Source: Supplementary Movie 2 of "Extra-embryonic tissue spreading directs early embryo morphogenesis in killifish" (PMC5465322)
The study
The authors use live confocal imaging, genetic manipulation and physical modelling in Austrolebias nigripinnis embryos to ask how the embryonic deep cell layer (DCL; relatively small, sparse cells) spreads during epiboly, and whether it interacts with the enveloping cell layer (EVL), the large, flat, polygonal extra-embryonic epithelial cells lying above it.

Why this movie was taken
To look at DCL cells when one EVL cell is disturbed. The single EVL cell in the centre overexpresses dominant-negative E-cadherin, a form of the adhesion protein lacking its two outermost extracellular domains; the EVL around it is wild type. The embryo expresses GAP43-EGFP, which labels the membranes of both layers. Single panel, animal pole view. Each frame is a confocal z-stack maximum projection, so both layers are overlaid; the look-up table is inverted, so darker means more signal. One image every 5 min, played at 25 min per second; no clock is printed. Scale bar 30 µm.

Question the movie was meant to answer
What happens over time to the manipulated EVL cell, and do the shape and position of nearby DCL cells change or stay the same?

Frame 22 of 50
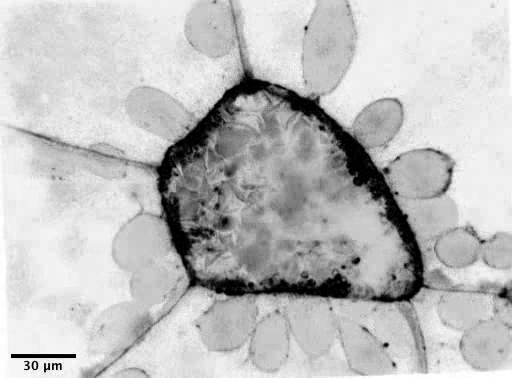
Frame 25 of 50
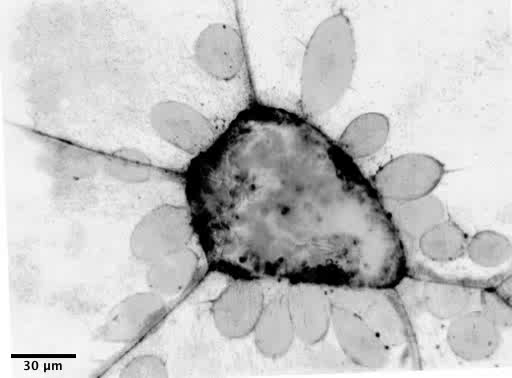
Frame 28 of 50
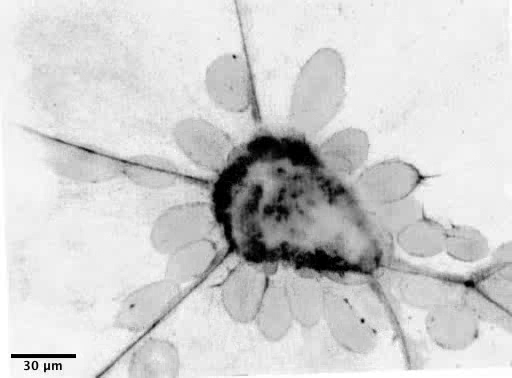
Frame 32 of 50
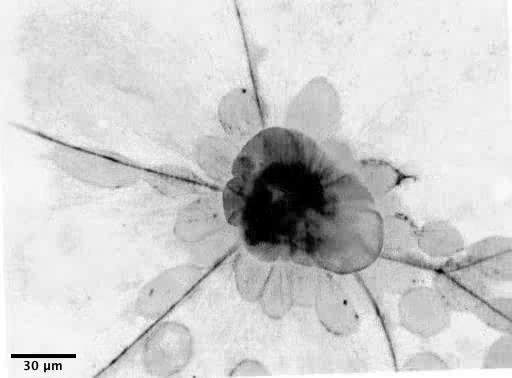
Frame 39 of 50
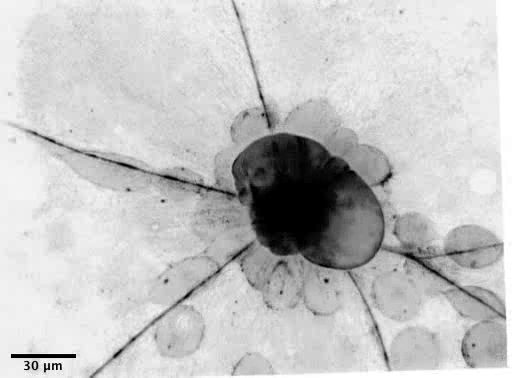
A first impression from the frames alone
The dense rim does not just shrink: a second, inner arc appears and takes over as the outer outline is left behind. In frames 25-27 the dense GAP43-EGFP rim and the cell outline coincide on this flank. By frames 28-29 a second dense bar lies inside and roughly parallel to the outer arc. In frames 30-31 the outer arc breaks into grainy patches and small lobes, while the inner bar thickens and joins the central mass that closes by frame 33. The notes describe one purse-string. The frames also fit a handover between two tiers: a ring slipping inward over the cell body, separate apical and basal contours that part, or interior folded membrane coalescing into a new constriction. A two-tier constriction would matter for whether the cell is being split or extruded. Depth and myosin are not visible, so the mechanism is inference.

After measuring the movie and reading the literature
Extruding cell briefly shows two dense membrane bands
In one filmed killifish surface cell being squeezed out of the embryo, one side showed two dense membrane bands about 15 micrometres apart for roughly 15 minutes, most likely because the cell bulges over a narrowing base while folded membrane gathers inside, although depth was not recorded in the movie.

Not testable here: no depth, junction or myosin signal, and one cell only. No claim about which arc contracts can be made.

When a surface cell is squeezed out, its neighbours close beneath it while its body bulges above. Seen from above, the edge of the body and the narrower base should part. Are the two dense arcs of frames 27-33 more than this?

They are real but local. On the left flank the outer band still moves inward (32.1, 29.1, 27.2 µm, frames 27-29) while an inner one brightens near 14 µm and hardly moves. Counting sectors with two dense bands gives at most 1 of 36 per frame in frames 20-27, then 7, 6 and 5, then none; the same five contiguous left sectors pass in 3 of 3 frames. Against a sudden origin, a looser threshold finds weaker inner bands on the left from frame 20, and one or two top sectors pass too. So existing inner membrane condenses; the outer arc does not slip in to make it. At lower left the edge of dense signal steps inward by 9 µm in one frame, and the outer remnant ends as patches on small lobes. At the top the single band moves in beneath a stationary pale outline.

A direct test favours bulging. From frame 29 to 33 the outline keeps its area (3269 to 3256 µm²), yet surrounding tissue converges by 3.5-6.5 µm in 4 of 4 sectors, and deep cells become partly hidden at its edge. The flow weakens on the left and top by frame 31, so closure beneath is inferred, not seen. Blur of part of the rim at frame 27 may exaggerate how abruptly lobes appear; drift and noise do not explain the arcs.

A second contractile ring is not excluded but is poorly supported: no closed second ring is seen, and the label marks membrane. The two other movies opened contain no extrusion.

The source paper describes one contracting ring. Fig. 4 draws one contour per time; its last contour looks small enough that it may reach these frames. Fig. 8a shows clumped dense signal inside the outline of a RhoA-treated surface cell, an unremarked resemblance. The nearest paper opened, on zebrafish surface cells, reports a ring leaving the junctions and splitting the cell, and recalls two parting rings in apoptotic extrusion. What is left is a short-lived descriptive detail in one killifish cell.

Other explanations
1. A second contractile ring takes over (12%). FOR: inner bar builds in place; abrupt 9 µm step at lower left; continuity with the bottom rim. AGAINST: no closed second ring in any frame; 5 of 36 sectors throughout; top and upper-left bands slide in; inner membrane was present earlier at lower density. Contractility untested.
2. Imaging-depth effect (10%; may contribute). FOR: local blur of the top/upper-right rim at frame 27; cap at full size by frame 29. AGAINST: left outer arc stays sharp in frames 24-28 (slope 81-90); no registration or noise jump; tissue convergence at constant outline is a motion, not a focus change.
3. Randomly placed vesicles unrelated to the rim (8%). FOR: grainy texture; scattered double-peak sectors before frame 27 and at 260-290°. AGAINST: five contiguous sectors in 3 of 3 frames.
4. The outer arc slips in to become the inner bar: rejected on the left by coexisting peaks about 15 µm apart.

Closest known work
Nearest: PMC6224566 (opened, passages), zebrafish EVL, vSrc. A junctional ring in the extruding cell constricts, relocates from the junctions to an oblique position and splits the cell into larger apical and smaller basal parts; its discussion says two junctional rings are seen in apoptotic extrusion, one moving basally and one staying. Same: fish EVL, apical body over a constricting ring, contours parting. Differs: trigger, Anillin marker, xz views. Left as new: a 3-frame, one-flank, inner membrane-rich arc in 1 cell of a killifish with dn E-cad. PMC5665469 (opened, passages): contractile ring in laser-damaged zebrafish EVL; the passages describe no second band. PMC7349681 (opened, passages): review; neighbours reinforce their interface and extend lamellipodia beneath the cell. PMC7810754 (not opened, abstract): discontinuous cables and basal lamellipodia in neighbours.

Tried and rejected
Double-peak counting around a segmented centroid: mask caught rim fragments in frames 10-17. The fixed-centre count with a 4 µm inner limit and grey 180 gave 15-16 sectors at frames 28-29, many from the central clump, so it overstated the band; repeated with a 10 µm limit and four thresholds. At the strictest trough criterion (180/70) frame 30 gives 0 sectors, so its two arcs are already merging. Double peaks in Movie 7: deep cells confound. Total dark signal not used as mass (saturation, maximum projection). Junction under the body cannot be followed once the body is black. My first statement that Fig. 4 clearly stops before these frames is withdrawn.

